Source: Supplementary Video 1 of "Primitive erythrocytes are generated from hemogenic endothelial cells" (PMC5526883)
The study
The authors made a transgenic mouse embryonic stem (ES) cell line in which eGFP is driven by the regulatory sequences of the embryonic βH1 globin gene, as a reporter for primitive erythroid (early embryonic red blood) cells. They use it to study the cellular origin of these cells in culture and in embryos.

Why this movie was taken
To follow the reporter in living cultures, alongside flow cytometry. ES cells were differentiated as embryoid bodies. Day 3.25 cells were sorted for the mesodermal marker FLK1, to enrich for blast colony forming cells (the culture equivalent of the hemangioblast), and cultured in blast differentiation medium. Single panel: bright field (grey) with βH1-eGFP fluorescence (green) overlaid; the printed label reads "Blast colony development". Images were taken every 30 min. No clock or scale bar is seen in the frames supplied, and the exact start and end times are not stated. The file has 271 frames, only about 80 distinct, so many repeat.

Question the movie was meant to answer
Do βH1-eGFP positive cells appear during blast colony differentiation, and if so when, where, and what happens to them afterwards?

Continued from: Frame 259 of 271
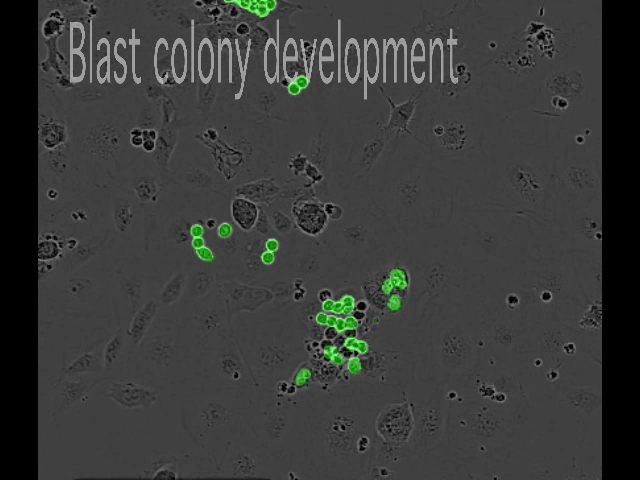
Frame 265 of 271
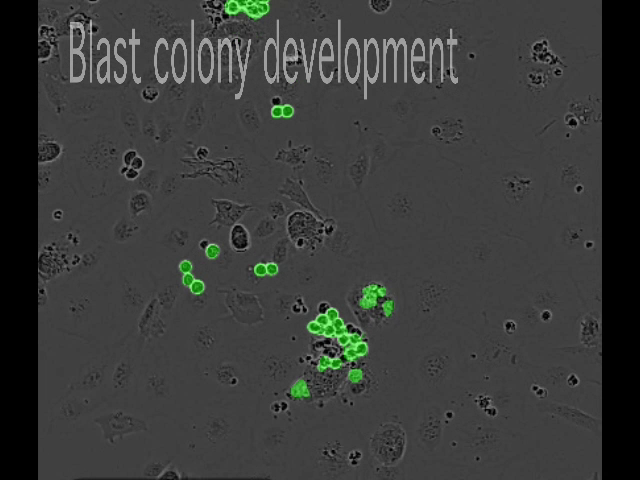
The βH1-eGFP positive cells of the lower colony are regrouping rather than dispersing. The short rows have joined into one packed sheet of round, distinct cells that continues as a chain down one side of a core of dark round bodies. Their number looks similar, so rearrangement through weak, reversible contacts explains this better than division, and my last reading of loosening adhesion was at most a passing phase.

Rounding is not yet final for every positive cell. The smooth cell or pair at the lower margin has become angular, and a separate positive cell on the upper lobe has too, which suggests renewed grip on the substrate or on neighbours. In the free trio the opposite happened: the lemon-shaped cell rounded up again.

Allowing for the field shift, both presumed sister pairs have turned but stay joined, and no free cell has clearly divided. The central knot remains reporter-negative, with a rougher border and a spindle cell now stretched against it, so adherent non-erythroid cells still remodel around it.

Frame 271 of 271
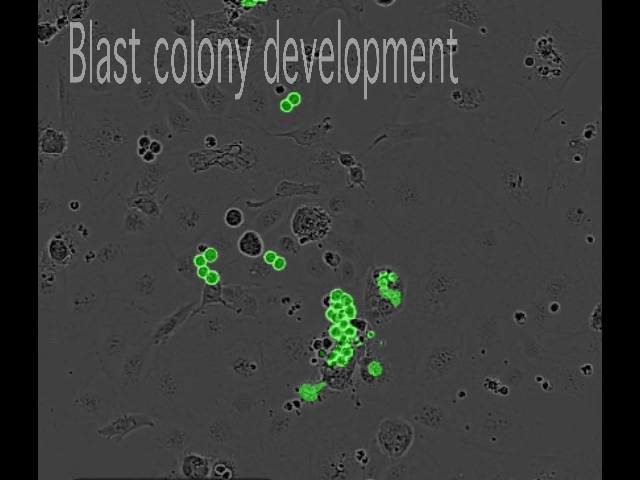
The βH1-eGFP positive cells end the movie still gathering through weak contacts. Most of the lower colony's sheet, chain and lower clump have drawn into one column of distinct round cells, leaving dark round bodies along its side. Cell-cell adhesion probably sustains this rearrangement, but the overlap prevents a count. The positive cell at the lower margin has extended a process toward the colony, so it can still grip or pull. Tiny positive particles beside the column are probably fragments, suggesting that some committed cells die.

The free trio and the nearby single cell now form a chain of four. The total is unchanged, so they joined rather than divided; both sister pairs have only turned.

The central knot stays compact and negative. Two round negative bodies now lie beside it. The earlier one has not shrunk and a star-shaped neighbour is gone, so that neighbour probably rounded up, perhaps to divide or detach.

Overall, the primitive erythroid programme appears late and mosaically, in small groups and within a compact colony. Some positive cells then detach and probably divide, but contact remains reversible and full dispersal is not seen.

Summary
FLK1-sorted mesoderm cells first crawl, spread and exchange contacts, then build adherent groups from which some cells enter the primitive erythroid programme. The file holds 46 distinct images, one every six frames, so at 30-min steps it covers about 22.5 h if no image was left out; the time since plating is unknown. Two views (frames 1 to 6, probably, and 127 to 132) show other areas. Until about 8 h (frame 101), cells migrated, rounded and respread, and no large group stayed compact. A small compact, previously dark body at the upper edge became βH1-eGFP positive by about 8.5 h (103). The lower group was a tight colony by about 11 h (133), partly by recruiting a neighbour. At about 13 h (157), a compact round cell elsewhere switched the reporter on, and between about 13 and 14 h the upper cluster went from about four to about eight cells. The lower colony turned on from about 14.5 h (175) and by 17.5 h (211) was mosaic and breaking into lobes. Afterwards, positive cells rounded, some left their neighbours, and three more free cells very probably divided (229, 253, 259). Contacts stayed reversible, so positive cells regrouped to the end, while flat, reporter-negative cells, perhaps endothelial or smooth muscle-like, spread around them.

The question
The movie answers partly. βH1-eGFP positive cells do appear, from about 8.5 h of imaging (103). Onset is bracketed in three places: the rounded body at the upper edge (dark at 91 to 96, positive at 103), a compact round cell of a small group (157), and patches within the previously dark lower colony (from 175). So the reporter first appears in cells that are already rounded or tightly packed. Afterwards, positive cells divide: the upper cluster roughly doubles with smaller cells, then grows from about seven to ten or eleven (211 to 235), and free cells probably divide too. Some detach and move off (211 to 229), but many stay packed or regroup (241 to 271). Ancestry through hemogenic endothelium is not shown, because there is no endothelial marker or continuous lineage. Essentially one field also gives no frequencies.

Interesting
Compaction and globin activation are separable. The central knot stayed reporter-negative to frame 271, while the lower colony turned mosaic. Negative cells could be later, in another lineage, or silencing the transgene. The observation is firm, the cause unknown. Longer imaging with CD41 and endothelial markers, then single-cell RNA sequencing of sorted cells, could separate these.

Rounding does not irreversibly end adhesion. A positive cell became a spindle and rounded again (187 to 198), and another extended a process by 271. This could be residual hemogenic endothelial adhesion or pulling by neighbours; I am moderately sure of the behaviour, not its origin. Live VE-cadherin and actin reporters, or integrin blocking, could test it.

Colonies may be mixed in origin. A crawling neighbour joined the lower colony before it compacted (101 to 139), so mosaicism could partly reflect different founders. Recruitment is fairly clear, but its link to fate is a guess. Mixing differently labelled FLK1-positive cells and tracking each founder would test it.

